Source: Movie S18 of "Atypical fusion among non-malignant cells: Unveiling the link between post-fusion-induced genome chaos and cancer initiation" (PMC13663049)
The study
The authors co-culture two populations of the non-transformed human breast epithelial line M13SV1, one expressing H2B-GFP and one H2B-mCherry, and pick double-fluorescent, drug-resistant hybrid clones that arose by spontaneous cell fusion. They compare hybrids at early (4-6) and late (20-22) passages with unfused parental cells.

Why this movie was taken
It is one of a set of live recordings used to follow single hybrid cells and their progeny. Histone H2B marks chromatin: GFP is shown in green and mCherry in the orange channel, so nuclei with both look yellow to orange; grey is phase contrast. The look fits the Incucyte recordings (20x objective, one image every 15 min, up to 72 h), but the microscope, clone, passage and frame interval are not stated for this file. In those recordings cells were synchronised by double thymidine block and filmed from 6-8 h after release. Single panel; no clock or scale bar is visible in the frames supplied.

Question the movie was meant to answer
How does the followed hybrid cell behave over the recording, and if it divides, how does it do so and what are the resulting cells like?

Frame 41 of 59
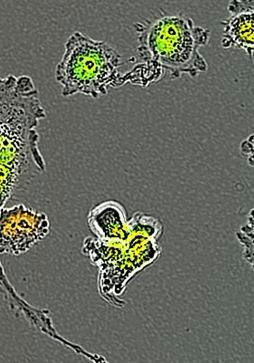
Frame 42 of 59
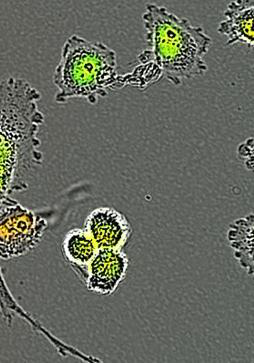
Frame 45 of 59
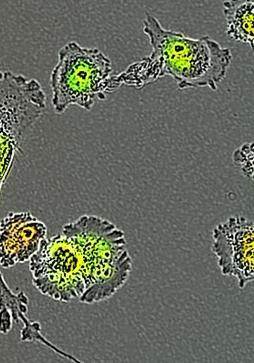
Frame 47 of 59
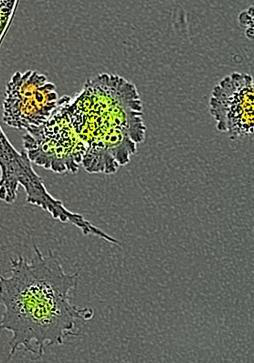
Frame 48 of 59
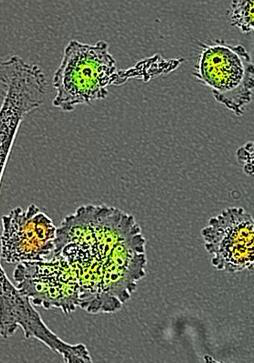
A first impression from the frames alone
Three-way furrowing of a binucleate hybrid ends in two unequal daughters. Frames show a rounded cell deforming into lobes (41), three H2B-bearing bodies meeting at a centre (42), crowding into a two-lobed mass by 44-45, and two daughters of very different H2B area at the end. From established knowledge, two nuclei can bring extra centrosomes, multipolar spindles and failed furrows. I infer that one furrow regressed, so the cell changed ploidy and nuclear number in one division. An alternative is two neighbouring bipolar spindles, one per original nucleus, which would give four chromatin sets but could also show three visible bodies. The two would have different genetic outcomes: mixed aneuploid sets versus separately maintained nuclei.

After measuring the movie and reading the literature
One multi-way division ends in two unequal daughters
In one filmed hybrid cell with two nuclei, division produced at least three visible bodies, yet it ended as one large cell with several nuclear lobes and one small cell with very roughly a fifth to a quarter of the visible chromatin colour.

What could not be tested comes first: spindle poles, membrane continuity and DNA content have no marker here. Two image substitutes did not help. An automatic lobe count found two pieces at frame 42 where the eye sees three, and a brightness profile could not tell a membrane from a nuclear edge. Everything below concerns one division of one cell.

A binucleate hybrid cell (frames 1-2) rounds up as one body for frames 34-40. At 41 it breaks into lobes with about four arms of H2B colour, and at 42 three rounded bodies, each with H2B colour, meet at a centre. The observation is there, with one addition: at 45-46 two cells are already spreading while a third body stays rounded on or between them. By 47-48 it is gone and its signal is continuous with the larger cell; the field jumps between 46 and 47.

By 52-59 there is one large cell with three or four nuclear lobes and one small cell. H2B-coloured area differs about threefold in 8 of 8 frames, 2.8 to 4.4 by threshold; one neighbouring connected pair, probably sisters, measures 1.0. The inequality is real, but the colour is not DNA content.

The best reading, about 75%, is separation of chromatin more than two ways with incomplete cytokinesis. 'One furrow regressed' is a minimum: four sets with three reunited and three unequal sets with two reunited both fit. Twin bipolar spindles, or a bipolar division with overlap, are less likely and not excluded. Regression versus refusion, ploidy change and extra centrosomes are untested.

In 0 of 4 distinct other movies is the sequence repeated in the frames sampled. File S14 reaches a similar outcome without a resolved three-body stage. Files S4 and S13 match in tested frames, and files S10 and S16 do not look like their captions.

The source caption reads 'Hybrid cell divides tetrapolar and form small daughter cells'. It reports multipolarity; refusion and failed cytokinesis appear as general categories. Rejoining in this movie is not described in the text read. Fig. 3B, which could show it, was not available.

The process is known: daughters of tripolar and tetrapolar divisions after genome doubling often fuse into multinuclear daughters with very uneven H2B (PMC13267767); multipolar division after cell fusion has been filmed (PMC6721694). What is left is one more example in a new host and a scoring caution: the class assigned at furrowing can differ from the outcome after spreading.

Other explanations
(a) Tetrapolar, four sets, three reunited: about 40%. For: nuclear lobes, area ratio, about four clumps at 41, the authors' caption. Against: only three bodies are seen at 42; ratio threshold-dependent; no spindle. (b) Tripolar, unequal sets, two reunited: about 35%. For: three bodies. Needs lobed or fragmented nuclei in the large cell. (c) Two side-by-side bipolar spindles, four sets: about 10%. Against: one chromatin mass while rounded; too coarse to exclude. (d) Bipolar anaphase with blebs or overlap: about 10%. For: watershed gives two pieces and two lobes at 43. Against: all three bodies at 42 hold H2B signal and a rounded body persists beside two spreading cells at 45-46. (e) Third body flattened beside or under the large cell without membrane continuity, or an outside cell: about 5%. For: membrane continuity not shown. Against: no outside cell enters, no third outline at 52-59. Regression versus true refusion cannot be told at this frame rate.

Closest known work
Nearest: PMC13267767 (opened): after whole-genome doubling in HCT116, daughters of tripolar and tetrapolar segregation 'often got fused with one another, resulting in multinuclear daughter cells', with two-daughter outcomes of strongly deviating H2B ratio. Same: event class, outcome and H2B readout. Differs: cytochalasin-induced doubling in a cancer line. What is left as new: only that one spontaneous-fusion hybrid of non-transformed breast cells shows it. PMC2996656 (Gisselsson 2010, multipolar mitosis and incomplete cytokinesis): requested, not in the open collection. PMC6721694 (passages): heat-stressed MGC-803 and MCF-7 cells; fusion-derived polyploid cells divide multipolar more often; differs by heat stress. PMC13325660 (passages): spontaneous tripolar mitosis in MCF10A with polyploid or variable progeny. PMC2289843 (passages): near-random segregation in multipolar mitoses. PMC13663049 (source, opened).

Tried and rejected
Watershed lobe count: two pieces at 42 and at 43, against my visual three; the method was not validated on a known three-body case. Luminance profile for an internal membrane: uninformative, sharpening makes nuclear edges as bright as the cell interface. Area ratio as proof of four sets: rejected, threshold-dependent 2.8-4.4. Bleb/overlap: judged unlikely, not excluded. Other movies as replicates: no clear repeat, file identity doubtful. Searches: checks.

